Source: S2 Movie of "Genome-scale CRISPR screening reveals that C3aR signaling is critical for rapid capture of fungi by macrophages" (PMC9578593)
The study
The authors screened gene knockouts in J774A.1 mouse macrophage-like cells challenged with the fungal pathogen Histoplasma capsulatum, then examined how one hit, the complement C3a receptor (C3aR), affects the cells' dealings with fungi.

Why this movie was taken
It is the vehicle-control (DMSO) half of a live-imaging comparison with cells given a C3aR antagonist, which are shown in other movies. J774A.1 cells expressing Lifeact-mEGFP (labels F-actin) were co-cultured with mCherry-expressing Histoplasma yeast, 5 per macrophage, in medium with 10% fetal bovine serum at 37°C and 5% CO2. This file shows only the transmitted-light (DIC) channel, in grey, as a single panel; the fluorescence from the same experiment is in S1 Movie. The printed clock runs from 0 to 51 min over 35 frames, about 90 s apart (the methods state 90 s intervals for 45 min). Scale bar 20 µm.

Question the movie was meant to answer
How do the shape, edge and position of an untreated macrophage-like cell change over time when yeast are nearby, and what happens between the cell and the yeast?

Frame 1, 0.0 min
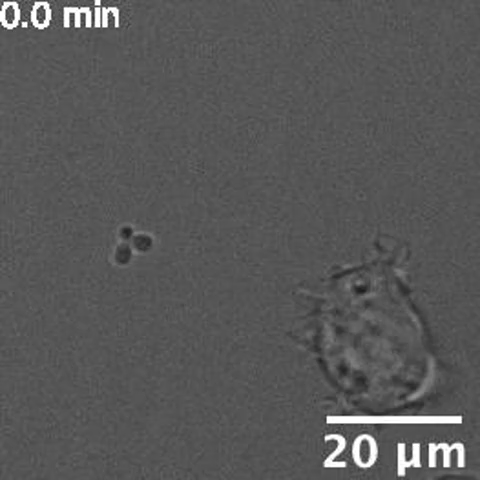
A J774A.1 macrophage-like cell and a cluster of *Histoplasma* yeast share the field but have not yet met: three yeast cells, each about 2-3 µm across, sit roughly 23-26 µm from the macrophage, about one cell length away. The smallest may be a bud. Yeast cannot swim, so contact will depend mainly on the macrophage crawling or extending toward them.

Macrophages move and engulf by polymerising actin under the membrane, which pushes out ruffles, thin protrusions and phagocytic cups. From other work, *Histoplasma* is recognised through the β2 integrin CR3 [PMC4488469]. Serum complement deposited on fungi can also release C3a, a soluble fragment that C3aR senses and that could in principle act as a directional cue. This vehicle control leaves C3aR unblocked, so it shows the baseline behaviour; one cell alone cannot prove that C3a guides it.

The macrophage is already active at its surface and only moderately elongated, about 17 by 23 µm. It carries fine spikes on the side nearer the yeast, but also ruffle-like folds at one end and small projections elsewhere; the companion Lifeact channel (S1 Movie) shows F-actin gathered at both, so a single front is not yet established. The dark, round body inside carries no mCherry in that recording, so it is more likely a vacuole or granule than an earlier-ingested yeast.

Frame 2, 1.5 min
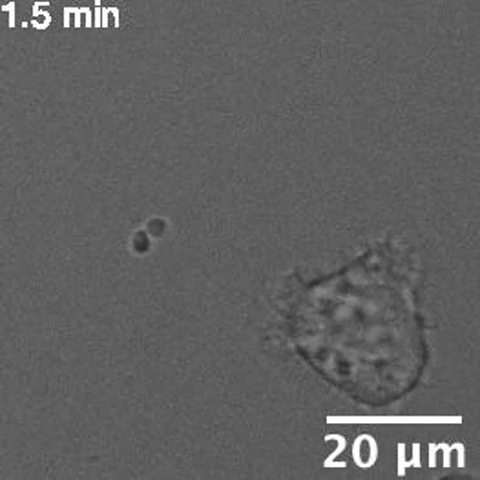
The macrophage pushes out the side facing the yeast while its far side barely moves, so it is spreading toward them more than travelling as a whole. Its body edge there advances about 4 µm in 90 s, with fine spikes and ruffles ahead of it, while the opposite edge shifts only about 1 µm. Such speed fits actin polymerisation driving the membrane forward. A second ruffled corner persists at the upper end, and the straight margin between the two may be held taut by cortical tension. The smooth, rounded lower end looks like an emerging rear. One interval cannot separate response to a fungal cue from random protrusion.

The yeast pair has itself shifted about 3 µm, partly toward the cell, probably carried by fluid or loosely settled. The gap to the nearest spikes is now roughly 18-19 µm, without contact. The third, smallest yeast cell drops out of view here, but a faint mCherry body still sits beside the pair in the companion channel (S1 Movie), so it has tipped out of focus rather than left; it turns with the others, as an attached bud would. The macrophage's dark round body is no longer distinct either; a focus change could explain that.

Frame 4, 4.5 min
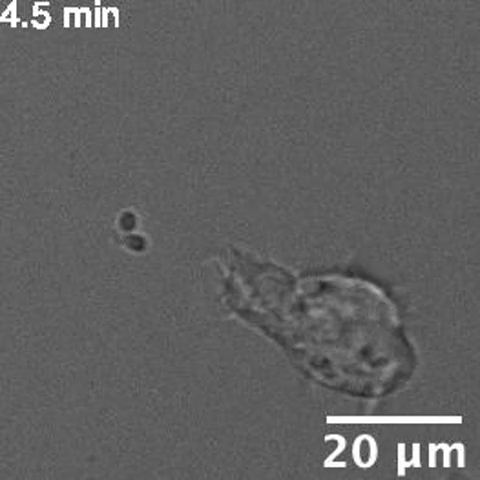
The macrophage has now polarised, committing to one front aimed roughly at the yeast. The side nearest them first throws out a ragged, forked set of ruffles, which then fill out into a broad lobe. The lobe's edge lies about 11 µm ahead of its starting position after 3 min, near 4 µm/min, a rate that fits actin-driven protrusion. Meanwhile the competing ruffled corner at the upper end collapses into a smooth, rounded margin. In other migrating cells, a dominant front suppresses rivals through membrane tension and Rho-driven contraction, which probably happens here too.

The cell stretches to about 30 µm because its rear moves only 1-2 µm, so extension still outpaces translocation. A thin strand trailing from the rear is probably a retraction fibre at a lingering adhesion.

The yeast pair has rotated and drifted slightly away, yet the gap narrows to about 9 µm from the foremost spikes, without contact. Persistent extension makes random flicker less likely, but cannot show that C3a is the cue.

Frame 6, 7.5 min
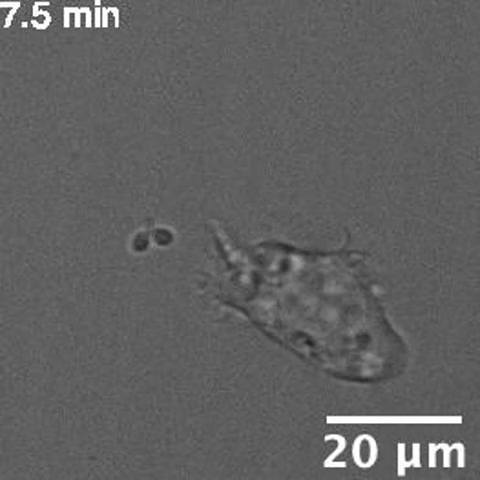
The macrophage shifts from extending its front to bringing its body up behind it. The foremost edge gains little, but the cell body fills the notch behind the earlier lobe, broadening the front, while the rear moves up about 2 µm and its trailing strand disappears. That fits rear adhesions releasing as actomyosin contracts, though no adhesion or myosin marker is present.

The front keeps remodelling. At 6 min it carries fine spikes, a faint thin sheet ahead of the margin and a round, vacuole-like body about 4-5 µm wide, probably a macropinosome formed as ruffles closed over fluid. By 7.5 min this body is hard to see by DIC, but the companion Lifeact channel (S1 Movie) still shows a round actin-free space there, so it has probably not been lost. Most spikes have gone, and a tapered finger about 7 µm long projects from the front, angled past the yeast. It is only one edge of the front: F-actin is packed into a broad crescent that faces the yeast.

The gap narrows to about 6 µm, still without contact, but mainly because the tumbling yeast pair drifts about 3 µm toward the cell. Proximity alone therefore cannot be read as chemotaxis.

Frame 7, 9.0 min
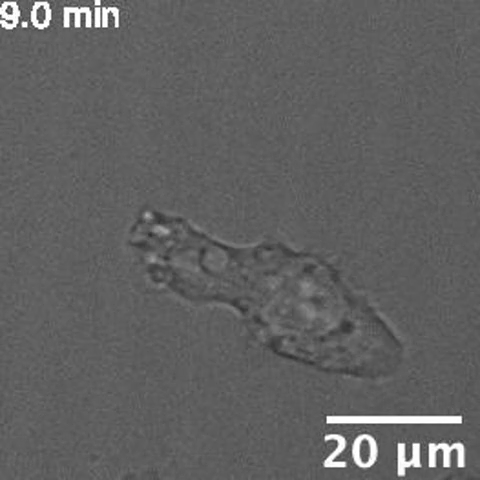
The macrophage drives a broad lobe, about 10 µm wide, over the place where the yeast pair lay and envelops it. Its front gains roughly 10-12 µm in 90 s, 7-8 µm/min and about twice its earlier rate, consistent with a burst of actin polymerisation. The tapered finger is gone, replaced by or absorbed into this lobe. The rear moves only about 1 µm, so the cell stretches to about 45 µm, with a narrow neck between lobe and body.

This time the cell's own advance closes the gap. Neither yeast is visible outside. In the companion channels (S1 Movie) the lobe is capped by dense F-actin, and a weak mCherry signal lies within the cap at its tip, close to where the pair lay. The yeast are therefore in contact with the lobe, mostly out of the confocal plane, and the cap probably is or contains the phagocytic cup; whether it has sealed cannot be resolved. Bright, folded texture at the tip is probably ruffling membrane around the yeast. The pale, round 4 µm vacuole farther back carries no mCherry and looks like a macropinosome.

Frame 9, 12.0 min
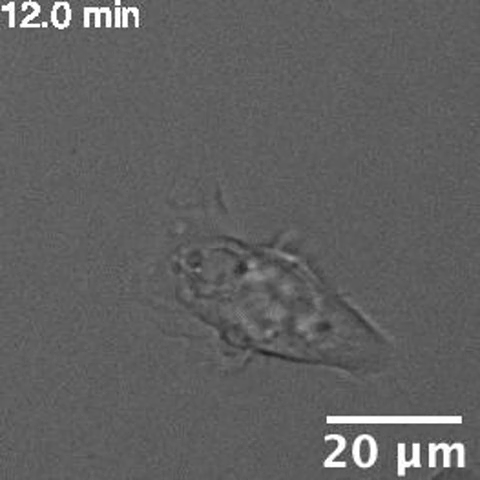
The macrophage pulls in the thick front lobe and carries its captured yeast back with it, shortening from about 45 to 35 µm. The lobe withdraws about 2-3 µm by 10.5 min, then roughly 5 µm more by 12 min. The rear tip moves only 1-2 µm, while the dark body behind the cell centre moves forward 3-4 µm and the narrow neck disappears. Actomyosin contraction, with loss of adhesion under the lobe, probably drives this.

No yeast reappears on the vacated ground, and two dark bodies of about 2 µm lie near the front. The companion channels (S1 Movie) settle what they DIC cannot: at 12 min three mCherry bodies, two large and one small, lie inside the thick front at this place, about 9 µm behind where mCherry was at 9 min. The whole cluster has been captured. The dense F-actin cap around the lobe has dispersed, as expected when a phagocytic cup finishes and its actin disassembles.

The front does not simply collapse: faint lines and edges now lie several micrometres beyond the thick margin. Weak Lifeact fills that zone, so it is a thin sheet of cell left spread as the thick lobe withdrew. Small ruffles also reappear along both flanks.

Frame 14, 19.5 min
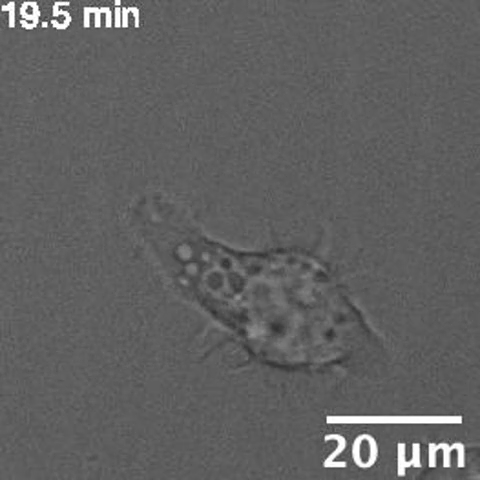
The macrophage, now carrying its captured yeast, finishes contracting and then re-extends along the same axis, so neither the withdrawal nor the cargo erased its polarity. Until 15 min it stays compact, about 32 µm long, with its thick body drawn away from a thin, still-anchored tail. A narrow front then emerges by 16.5 min, becomes a knobbed finger by 18 min and broadens into a lobe by 19.5 min. The tip gains about 9 µm in 3 min, then slows as the front widens, which fits renewed actin-driven protrusion. The tail barely moves, so the cell stretches to about 44 µm without much net travel. Fine flank spikes could be filopodia or retraction fibres.

Behind the front, pale 1-2 µm vacuoles appear, probably macropinosomes or other endocytic compartments. Beside them lie two touching, darker round bodies, each about 3 µm across; a similar dark pair was there at 16.5 min. These are the yeast: in the companion channels (S1 Movie) each carries mCherry, a third, smaller mCherry body sits against them, and Lifeact leaves a clear space around the group at 13.5-16.5 min, as a phagosome would. The first cluster has thus been kept together inside the cell.

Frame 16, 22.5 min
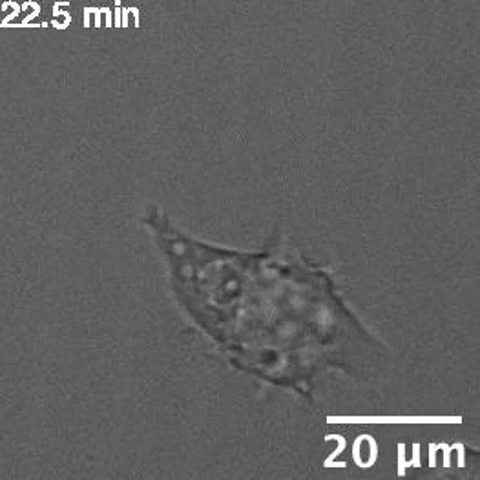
The macrophage stops extending its front and shifts surface activity to its flanks. The broad leading lobe narrows by 21 min to a knob holding a small pale vesicle, then to a spiky tip by 22.5 min. The tip withdraws only about 2-3 µm and the tail stays anchored, so the cell remains about 42 µm long: the front loses width more than reach. F-actin still fills the small tip in the companion Lifeact channel (S1 Movie), so the front has shrunk to a remnant rather than lost its actin; contraction, with adhesion persisting at both ends, would explain this.

Meanwhile ruffles and spikes flare from both flanks at 21 min, rich in F-actin. On the lower flank the margin bulges outward and leaves a pointed corner several micrometres beyond its former edge, and a dark body inside shifts about 4-5 µm the same way. Local protrusion is probably competing with the old front.

The dark pair behind the front loses its clear outline, becoming an irregular body with a bright centre. The companion channel still shows two rounded mCherry bodies there, so the captured yeast are intact and have turned or shifted in focus. The dark body in the lower flank carries no mCherry and is probably a vacuole or granule.

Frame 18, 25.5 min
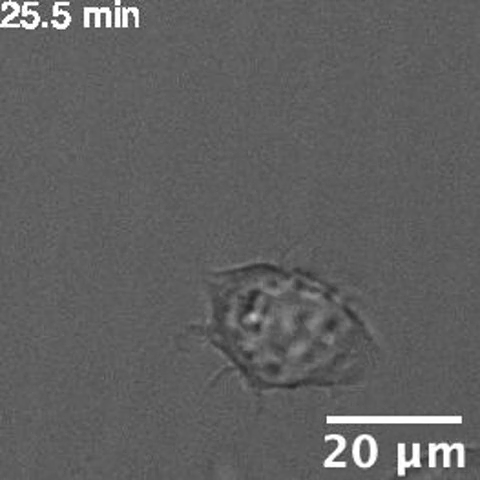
The macrophage abandons its long front and pulls it back into the body, the second such withdrawal and a fuller one than at 10.5-15 min. The tip retreats about 6 µm in each of the two 90 s steps, near 4 µm/min, while the tail shifts only about 2 µm. The cell shortens from about 41 to 27 µm, without travelling forward. Front adhesions have probably released while rear ones hold, letting actomyosin contraction draw the front inward.

The pointed front becomes a blunt edge strung between two corners, perhaps lingering adhesions. Curved fibres 4-5 µm long along the lower flank contain F-actin in the companion channel (S1 Movie) and could be retraction fibres or filopodia. The lower-flank protrusion, which looked like a rival front at 22.5 min, has not taken over.

The irregular body behind the front is the captured yeast, and the contraction carries it rearward about 5-6 µm. Its mCherry weakens sharply over these 3 min, from two bodies to one faint one, while dark bodies beside a bright spot remain at the same place by DIC; the yeast are probably tilting out of the thin confocal section as the cell thickens. The pale vesicles near the tip are no longer distinct.

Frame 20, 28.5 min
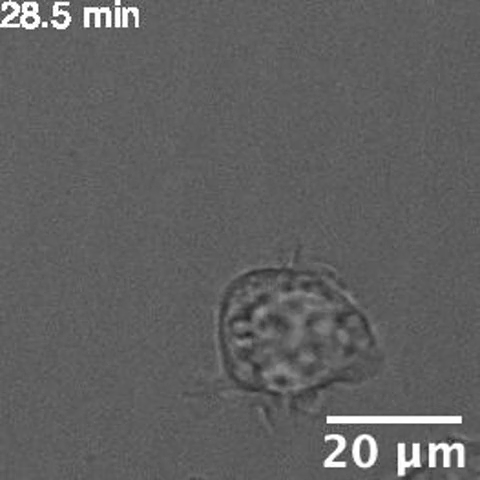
The macrophage loses its old front and rounds up, while small protrusions keep probing from its sides. The front edge, still strung between two corners at 25.5 min, straightens by 27 min and is a smooth convex margin by 28.5 min. It retreats only another 1-2 µm and the cell stays about 24-25 µm long, so the fast withdrawal is over. Release of the corner adhesions, letting cortical tension round the edge, would explain this.

At 27 min the lower flank pushes out a ring-like fold about 4-5 µm wide. In the companion Lifeact channel (S1 Movie) it is a dense ring of F-actin, which fits a ruffle curling into a macropinocytic cup and argues against a young bleb. By 28.5 min it is gone, leaving straight fibres and a smaller ruffle nearer the tail, and a round, actin-free space 2-3 µm across lies just inside the same corner. The cup probably closed over fluid, although closure itself was not caught.

The captured yeast now look by DIC like a row of small dark and bright bodies. One faint mCherry spot remains there at 27 min and none at 28.5 min, so they have probably moved out of the confocal section; DIC alone would wrongly suggest vesicles only. A separate dark body, about 2 µm, persists near the lower margin without mCherry and is probably a vacuole or granule.

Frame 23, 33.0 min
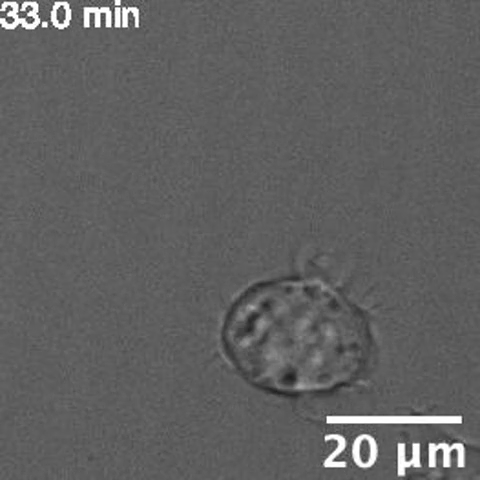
The macrophage makes one brief attempt to spread again, then completes its rounding by drawing in the tail that had stayed anchored through both earlier withdrawals. At 31.5 min the lower corner of the old front spreads into a flattened edge holding a ring about 3-4 µm wide. In the companion channel (S1 Movie) the ring's centre is free of Lifeact and lies behind an F-actin-rich corner, so it is probably a vacuole inside the cell, perhaps a macropinosome, rather than a fold. By 33 min that corner has pulled in about 5 µm and only a small actin-free spot remains, so the vacuole has shrunk, moved or left the section. The pointed tail also disappears, leaving a smooth oval about 22 by 17 µm. Loss of adhesion at both ends, with cortical tension now dominant, would explain this.

Surface activity continues: a curled, F-actin-rich ruffle reaches 4-5 µm from the upper flank, and fine spikes line the side toward the old rear. Polarity is weak, but a reversal is not established.

The dark 2 µm body near the lower margin stays compact throughout but carries no mCherry, so it is probably not one of the yeast. The changing cluster near the old front lies where the captured yeast were last labelled, although they stay out of the confocal section during this interval.

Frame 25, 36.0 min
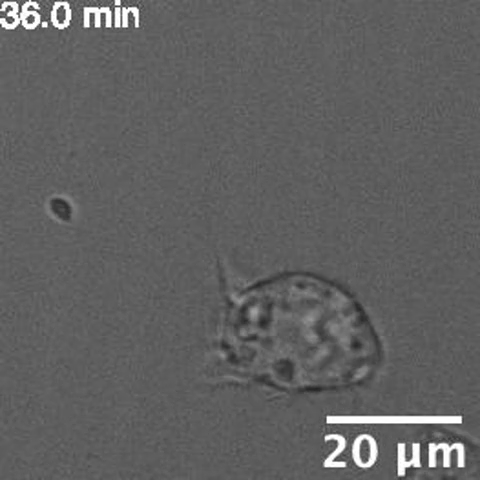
The macrophage starts to re-polarise, shifting surface activity to the side that faces a newly arrived yeast. At 34.5 min it still carries spikes and a small ruffle toward its old rear, but a small tuft appears on the opposite side. By 36 min the old rear is smooth and rounded, while the yeast-facing edge has flattened, with fine spikes up to 6-7 µm long and a lower corner pushed out about 4 µm. In the companion Lifeact channel (S1 Movie) the bright patch at the old rear fades as the yeast-facing edge stays F-actin-rich. The rear has not followed, so this is actin protrusion redistributing rather than travel.

The yeast, about 3 µm long, lies roughly 25-30 µm from the cell body. Its change from a blurred bright spot to a sharp dark body shows it coming into the focal plane. Tuft and yeast first appear together, so the frames cannot show that one prompted the other; the earlier polarity axis may simply have re-emerged.

Inside, a faint mCherry body becomes detectable at 36 min in the bright-centred cluster near the yeast-facing edge. The earlier captured yeast are therefore still held there and have come back into the confocal section. The dark body near the lower margin persists without mCherry.

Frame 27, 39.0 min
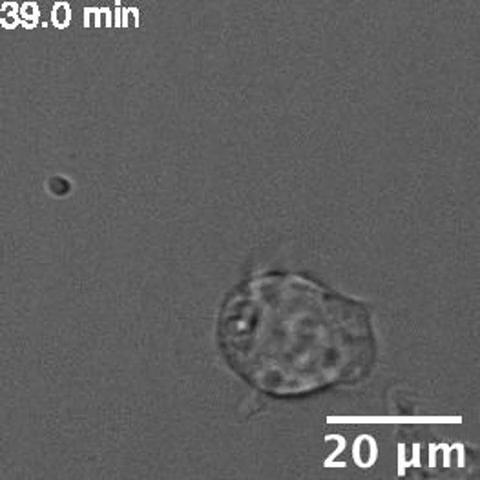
The macrophage fails to sustain the front it was rebuilding and starts a flat lobe at the opposite end. By 37.5 min the yeast-facing edge has lost most of its spikes and rounded, while a pointed fold appears at the old rear. By 39 min that end has become a broad, granule-poor lobe. Its rim is dimmer in the companion Lifeact channel (S1 Movie) than the yeast-facing cortex, which fits a bleb or a passive, thinned edge better than an actin-rich young lamella. Its margin barely passes the former edge, so the cell has thinned there rather than advanced. Small F-actin-rich ruffles persist on the flanks, fitting actin protrusion switching sites without a stable polarity.

The yeast swings about 5 µm toward the cell and then back, tumbling and staying roughly 30 µm from it, so it is drifting freely. A neighbouring cell's ruffled edge now reaches within about 4-5 µm of the new lobe, but one coincidence cannot show that it prompted the switch.

The captured yeast remain inside the yeast-facing end, where mCherry marks a body beside the bright-centred cluster. The dark body near the lower margin stays compact and carries no mCherry.

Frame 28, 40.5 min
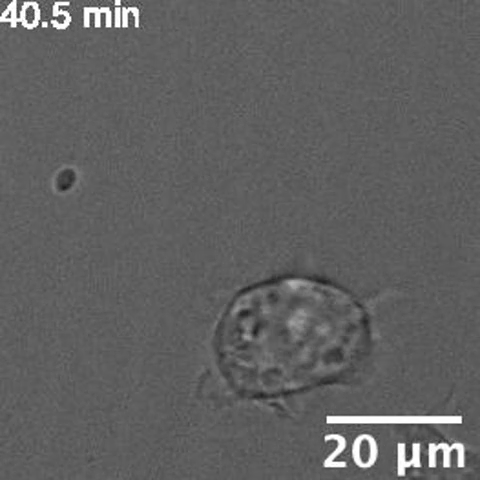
The macrophage does not build its new lobe into a front: within 90 s the broad, granule-poor end is reabsorbed into a smooth oval about 22 by 18 µm. Its margin pulls back only about 1 µm, but granules now reach that edge, so cytoplasm has refilled it. The brief lifetime fits a bleb pulled in by re-formed cortical actin, or a thin edge that failed to adhere.

Activity scatters again. The lower margin on the old-front side bulges about 2 µm, with a faint curled ruffle beyond it, while spiky folds persist underneath and a thin projection appears at the opposite end. The companion Lifeact channel (S1 Movie) shows F-actin in the ruffle and folds. Protrusion therefore continues without a lasting axis.

The neighbour's ruffled edge also withdraws, but shared timing does not show signalling. The free yeast tumbles, moving only about 1 µm, still roughly 30 µm away. Inside, two mCherry bodies lie together near the yeast-facing edge, so at least two captured yeast are still there, beside the bright-centred cluster. The dark body near the lower margin now looks paler and ring-like, and it and another nearer the vanished lobe carry no mCherry; both are probably vacuoles or granules.

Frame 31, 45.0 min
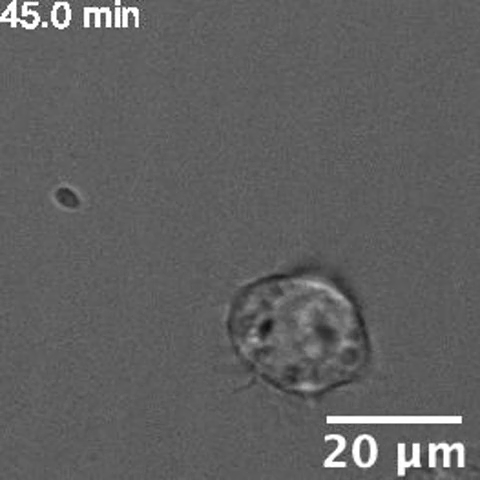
The macrophage makes two short-lived corners, then rounds up further, so it still cannot turn local protrusion into a lasting front. At 42 min the yeast-facing margin straightens between two corners with spikes at the lower one, while a small ruffle rises from the upper flank. By 43.5 min the lower corner has pulled in and the underside is drawn to a spiky point. By 45 min that too is nearly gone, leaving a cell about 21 by 18 µm with one fine fibre, 3-4 µm long. Brief adhesions giving way under cortical tension would explain this; the dark, soft upper border may mean the cell is also becoming taller.

The yeast-facing edge ends about 2 µm farther back, while the free yeast tumbles and drifts roughly 3 µm, so neither closes the gap. Inside, the dark and bright bodies near that edge regroup into one compact dark body of about 2 µm beside bright spots. A bright mCherry body overlies the bright spots at each time in the companion channel (S1 Movie), so at least one captured yeast is part of this group; the dark body next to it is not clearly labelled. The neighbour's edge has withdrawn further.

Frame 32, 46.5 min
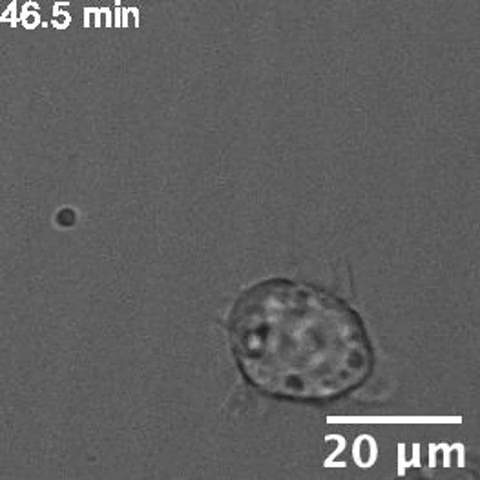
The macrophage keeps its rounded body but feels outward through thin membrane at several sites at once, so protrusion continues without setting an axis. The body stays about 21 by 18 µm, while fine fibres about 5 µm long stand off the upper flank, a short spike points from the yeast-facing edge, and faint veils lie at both lower corners. The veil toward the old rear reaches 3-4 µm out with a curled rim, probably a thin ruffle. The others could be filopodia or retraction fibres. Sharper focus may reveal some of them, since the dark, soft upper border has also gone; that weakens my suggestion that the cell was growing taller.

Inside, the compact dark body near the yeast-facing edge now looks like dark material around a bright centre. A bright mCherry body overlies it in the companion channel (S1 Movie), so a captured yeast is there. Several smooth, round bodies of 1-2 µm along the lower and rear margins carry no mCherry and are probably vacuoles. The free yeast tumbles end-on and drifts about 3 µm, still nearly 30 µm away and without contact.

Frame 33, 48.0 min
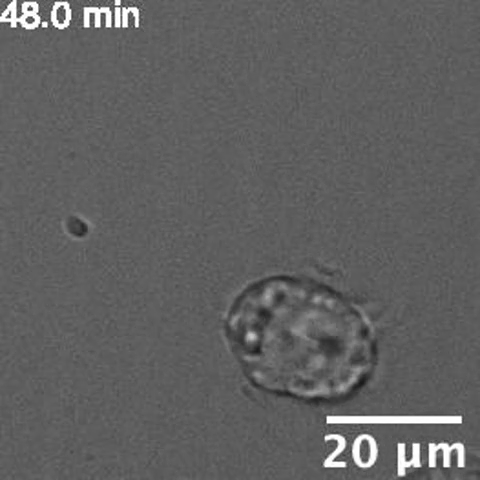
The macrophage withdraws or folds most of the thin membrane it had just extended and replaces it with small ruffles elsewhere, so none of its probes becomes a front. The veil toward the old rear and the spike facing the yeast are gone, and the lower yeast-facing veil has shrunk to a short fold close to the body. On the upper flank, a curled ruffle 3-4 µm wide stands about 2 µm off the margin where long fibres had been, with faint spikes nearer the old rear. Turnover within 90 s fits actin protrusions that fail to adhere, though refocusing may hide some. The body remains about 22 by 18 µm, with no real displacement.

Inside, the round bodies along the lower margin lose their crisp outlines, while a central dark patch sharpens, possibly a nucleolus. The bright-centred cluster near the yeast-facing edge persists and still carries strong mCherry in the companion channel (S1 Movie), so it includes captured yeast.

The free yeast tumbles and shifts about 1 µm, leaving a gap of roughly 26-27 µm; drift, not the cell, narrows it.

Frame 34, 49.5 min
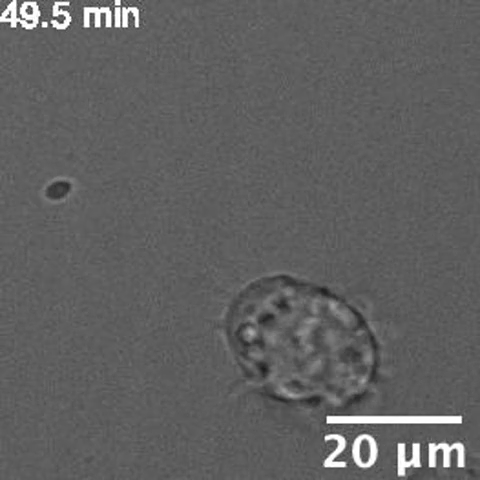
The macrophage clears granules from a crescent of cytoplasm along its yeast-facing end, without pushing that edge outward. The smooth zone is about 3-4 µm deep, yet the margin stays within about 1 µm of its former position and the body remains about 22 by 18 µm. In the companion Lifeact channel (S1 Movie) F-actin lines the margin as a thin cortex but does not fill the crescent, so a deep actin-rich lamella is not supported; a shallow bleb that has regained its cortex, organelles shifting away or a focus change could explain it. The similar zone at the opposite end at 39 min refilled within 90 s, so this is not yet a front.

Elsewhere, the upper ruffle vanishes, a fine fibre about 4 µm long stands off the lower yeast-facing corner, and the lower margin becomes uneven. Small protrusions are still changing sites.

The bright-centred cluster now includes a dark-rimmed ring about 3 µm across. The mCherry body lies against the ring's lower side, so the ring itself may be a vacuole, or a yeast out of the confocal section, next to the labelled one. The free yeast drifts about 5 µm, widening the gap to roughly 30 µm, so the clear zone does not accompany any approach.

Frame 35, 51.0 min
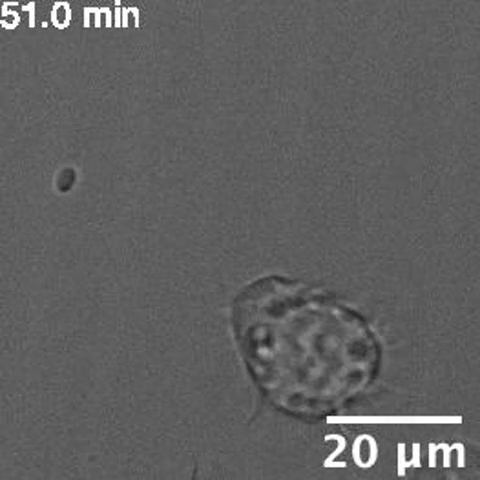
The macrophage keeps its granule-poor, yeast-facing zone for a second frame and gathers it into a cap at the upper corner, now about 5 µm deep. The cap deepens because the granular body draws back about 2 µm, while the cap's outer edge barely advances. The lower yeast-facing margin pulls in about 1 µm and the underside bulges 2-3 µm, with strong F-actin along the bulge in the companion Lifeact channel (S1 Movie), so contents are probably being redistributed by contraction. Persistence makes a focus change less likely than I allowed at 49.5 min. F-actin again lines the cap without filling it, so a slow bleb with a cortex, or organelles drawn back from a thin edge, fits better than an actin-filled lamella.

The lower-corner fibre has swung into a 4-5 µm curve and contains F-actin, fitting a loosely held retraction fibre or a filopodium. The bright-centred cluster changes form again and still carries mCherry. The free yeast tumbles about 2-3 µm, leaving a gap near 30 µm.

Over 51 min, this cell extended to the first yeast cluster, engulfed it at about 9-12 min, re-extended once, then rounded up with yeast still inside. Capture rests on the companion mCherry channel; C3a-guided movement is not proven.

